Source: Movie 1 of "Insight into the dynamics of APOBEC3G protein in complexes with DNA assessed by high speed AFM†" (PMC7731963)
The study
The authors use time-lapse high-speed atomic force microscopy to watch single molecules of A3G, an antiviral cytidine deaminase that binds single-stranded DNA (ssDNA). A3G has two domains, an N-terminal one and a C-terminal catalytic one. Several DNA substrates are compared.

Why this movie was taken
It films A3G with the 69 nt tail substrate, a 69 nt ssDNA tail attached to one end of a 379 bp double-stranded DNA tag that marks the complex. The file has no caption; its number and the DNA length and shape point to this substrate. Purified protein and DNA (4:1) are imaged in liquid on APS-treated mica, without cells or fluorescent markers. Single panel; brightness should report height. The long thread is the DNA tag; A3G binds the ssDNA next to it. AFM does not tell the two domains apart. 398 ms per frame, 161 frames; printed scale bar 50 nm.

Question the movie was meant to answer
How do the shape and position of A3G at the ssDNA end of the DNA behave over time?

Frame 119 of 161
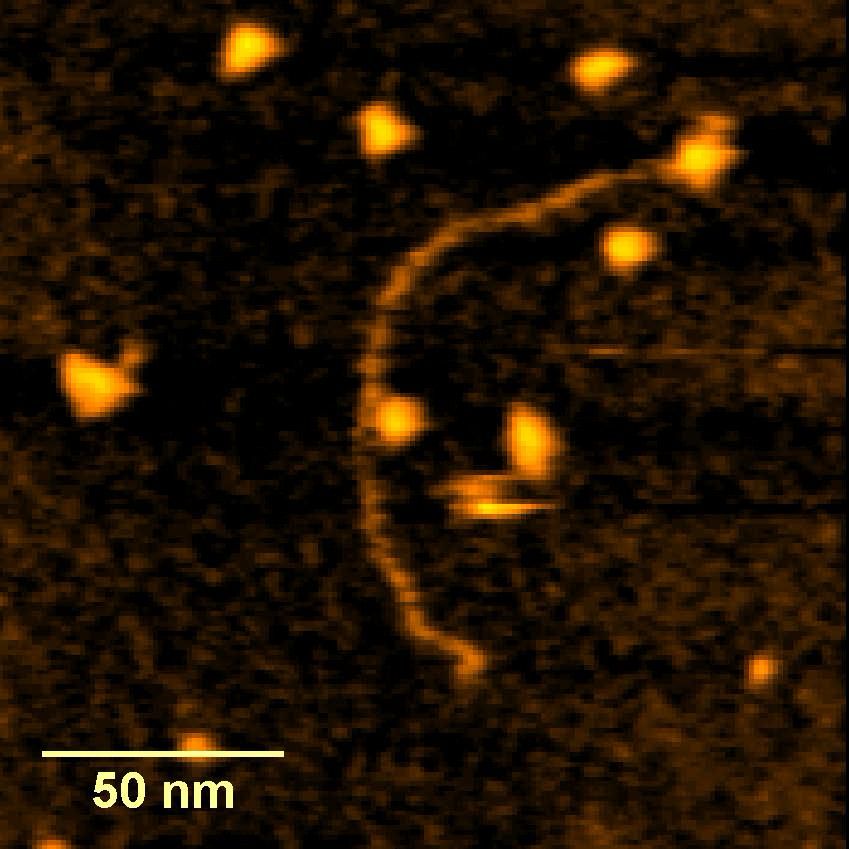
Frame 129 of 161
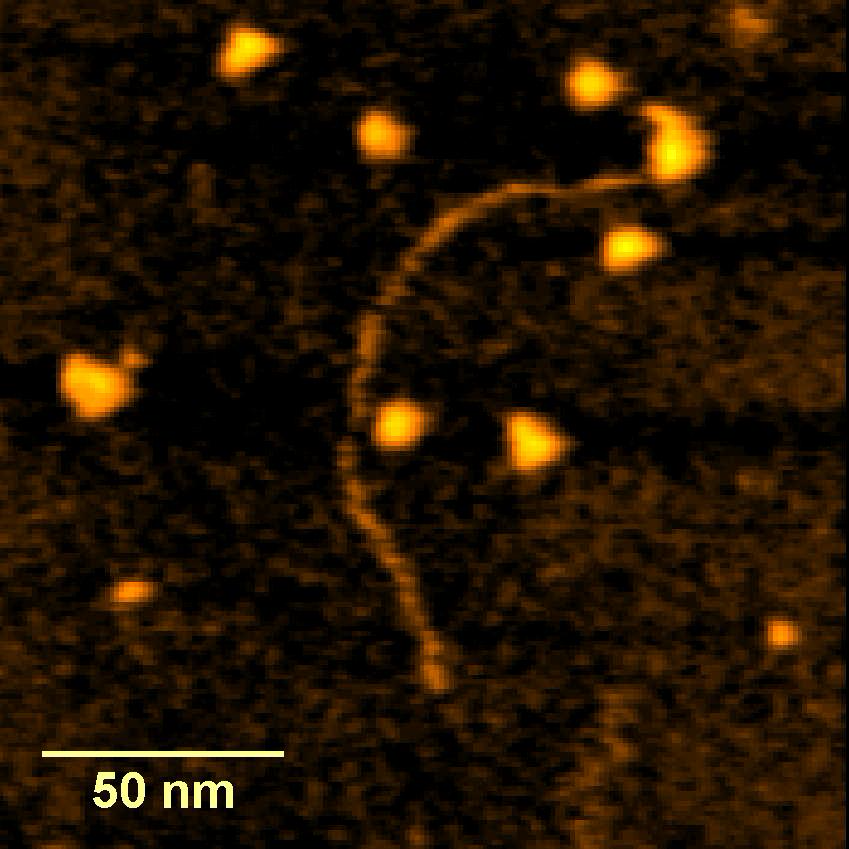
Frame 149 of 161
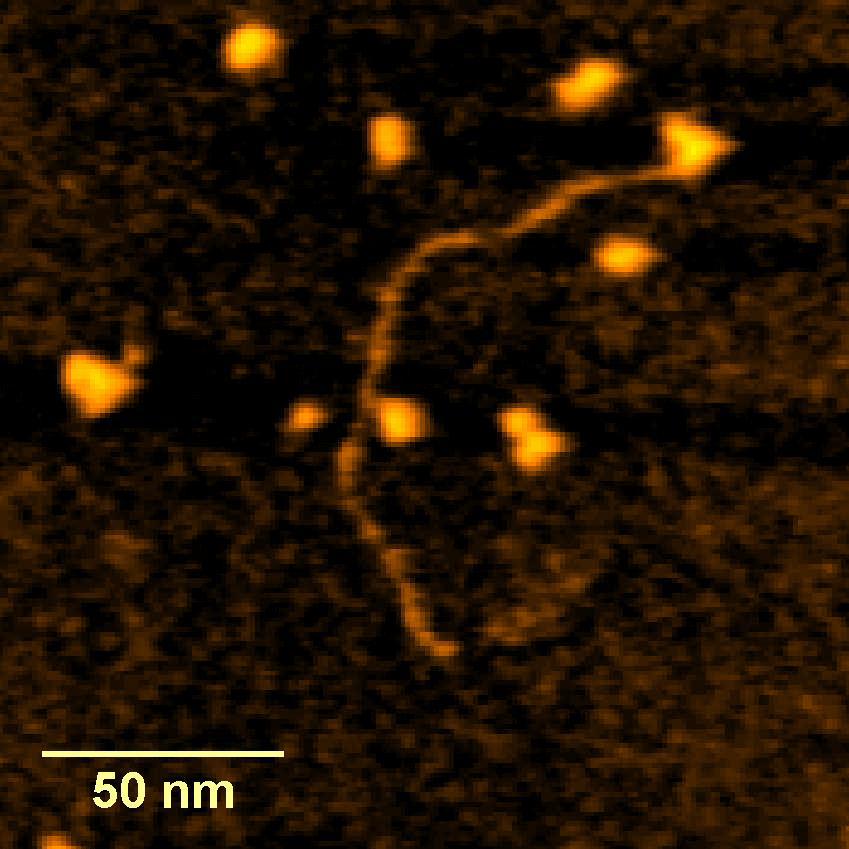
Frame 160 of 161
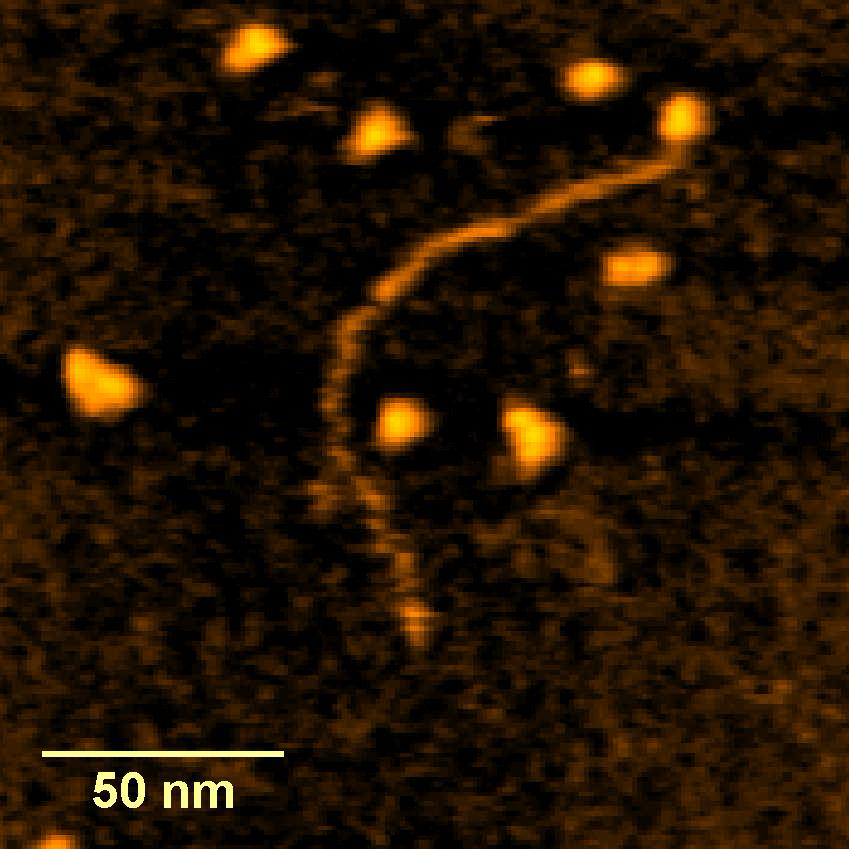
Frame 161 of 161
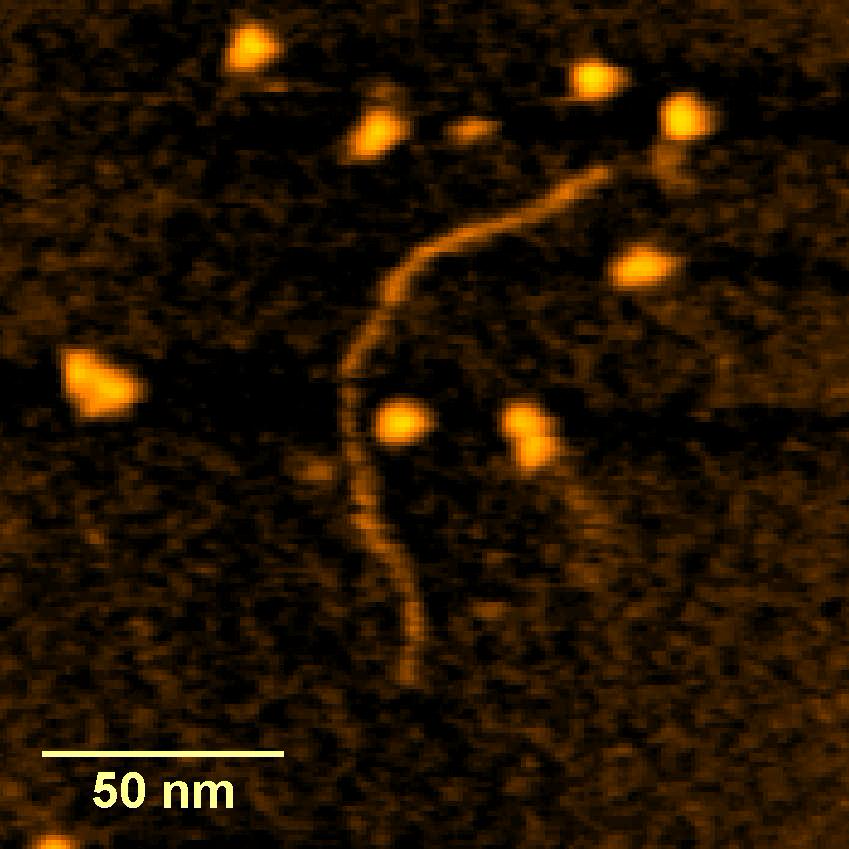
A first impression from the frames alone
Single-step loss of about one A3G-sized unit from the tailed end, with the neighbouring free A3G shrinking and loose material appearing at about the same time. Seen: the complex is notched and large in frame 151. By frame 153 it is a small oval the size of a free A3G, and it stays so. The nearest free A3G on the outer side, elongated in frames 147-151, is also compact by frame 156. Faint mobile bodies appear nearby in frames 156 and 160, and a small distinct particle lies roughly 45 nm from the complex in frame 161. Inference: a dimer on the tail may have lost one subunit, and the loose bodies may be that subunit or material shed by the neighbour. Most earlier notes treat these events separately; their near coincidence is unexplained. Loss caused by the tip or a passing molecule is the main alternative.

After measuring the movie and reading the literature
DNA-bound APOBEC3G abruptly loses a piece
In one filmed complex, the antiviral protein blob at the end of a DNA thread loses about a third of its size between two scans and stays small for the last nine frames; whether the lost piece is a second protein molecule, a fragment or something else cannot be told.

First, what could not be tested: nothing in these files identifies the lost piece, calibrates its volume, or separates spontaneous departure from removal by the tip. This is one event in one complex, followed for nine frames.

The protein blob at the end of the DNA does become smaller at frame 153. Its area falls from 82±11 nm2 (frames 140-152) to 56±3 (153-161), and its height-weighted signal from 8.5 to 5.7. Earlier dips to this size lasted two frames at most; now all nine frames are small. Five other particles keep their signal, so the tip did not simply sharpen.

The loss is not clearly one A3G. Thresholded volumes suggest 0.6-0.8 of a small free particle, but wide discs without a threshold give only 0.42-0.44. The coincidence with other events also fails: the neighbour had been swollen only briefly and was shrinking before 153, loose bodies are no more frequent than earlier, and the frame 161 particle is far too small.

The simplest reading is that a loosely held lobe left. In frame 123 the complex is seen as two bodies, and the larger equals the final particle. Elsewhere in the field two free particles split or shed a body. The same laboratory found mostly dimers on similar DNA at the same ratio, so the lobe may be a second A3G. Its small size argues against that, as does the report that dimers do not leave ssDNA within 1000 s. A streak through the complex in frame 152 leaves room for the tip.

This bears on the source paper, which reads the two lobes as domains of one monomer. Its Fig. S2 appears to plot this complex as a long-lived dumbbell, stopping at frame 146, six frames before the loss. A joined domain should not leave for good. Compaction into a globular monomer remains possible (about 20%), though it should not remove signal and is said to last about one frame. Fig. 4A might cover the later frames; if so it shows dumbbells again after the step, against my reading, but I could not establish that it is this molecule.

The other two movies give 0 of 2 repeats in a weak test. The loss itself is not in the paper. A3G dimers on ssDNA are known, so this is a new case of a known kind at most; a 2013 AFM paper that may precede it could not be opened.

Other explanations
1. One A3G monomer going from dumbbell to compact globular (paper's model), about 20%. For: described in the paper; small frames at 65 and 83 recovered; the lost amount (about 0.4) is less than a molecule; final aspect 1.33 resembles the paper's globular 1.3. Against: height-weighted signal falls, also with wide discs; 9 consecutive small frames against a stated globular lifetime of 0.39 s.
2. Fragment or a different small protein leaving, about 25% (within the 65% for a separate unit). For: lobe and loss are smaller than free A3G; similar small bodies wander nearby (frames 33, 64-66). Against: no identification possible.
3. The lobe is still tethered but too mobile or lifted to image, about 13%. For: brief recovered dips. Against: 9 of 9 frames small.
4. Tip-assisted removal, about 40% as trigger, compatible with any departure. For: a streak across the complex in frame 152. Against: streaks also occur without loss (frame 97).
5. Tip sharpening or rescaling, below 2%: other particles do not shrink together.
6. Shared cause with neighbour or loose bodies: not supported.

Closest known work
PMC6298963 (opened, passages), nearest: same lab's AFM volumes of A3G on hybrid DNA, mostly dimers at 4:1. Same: protein, DNA approach, stoichiometry question. Differs: static histograms. Left as new: one real-time partial loss from one complex, with identity of the piece unknown.
PMC4621513 (opened, passages): complexes primarily dimers by AFM volume.
PMC5605669 (opened, passages): monomers leave at about 0.013 per s, dimers not within 1000 s; optical tweezers.
PMC7731963 (source, read): transient lobe separation read as two domains of a monomer.
PMC3844295 (2013, AFM of A3G oligomerization and dynamics): could not be opened; may already show such dissociation.
PMC6946564 and PMC6994475: abstracts only.

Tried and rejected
Forward tracker confused complex and neighbour (discarded; replaced). First loose-body script failed (fixed in 13). Rejected: tip sharpening (22), spliced frames (2), excess of loose bodies (13), frame 161 body as the lost unit (13). Not usable: automatic step search in the other two movies (29, 35). Went against my reading: threshold-free disc loss of only about 0.4 free particle and nearly no change at the smallest radius (44); recovered dips at frames 65 and 83 (13). My earlier view that Fig. 4A is another molecule is withdrawn as undecided (41, 45). A decline of the complex near disturbed frame 64 (94±10 to 77±14 nm2) was not pursued.

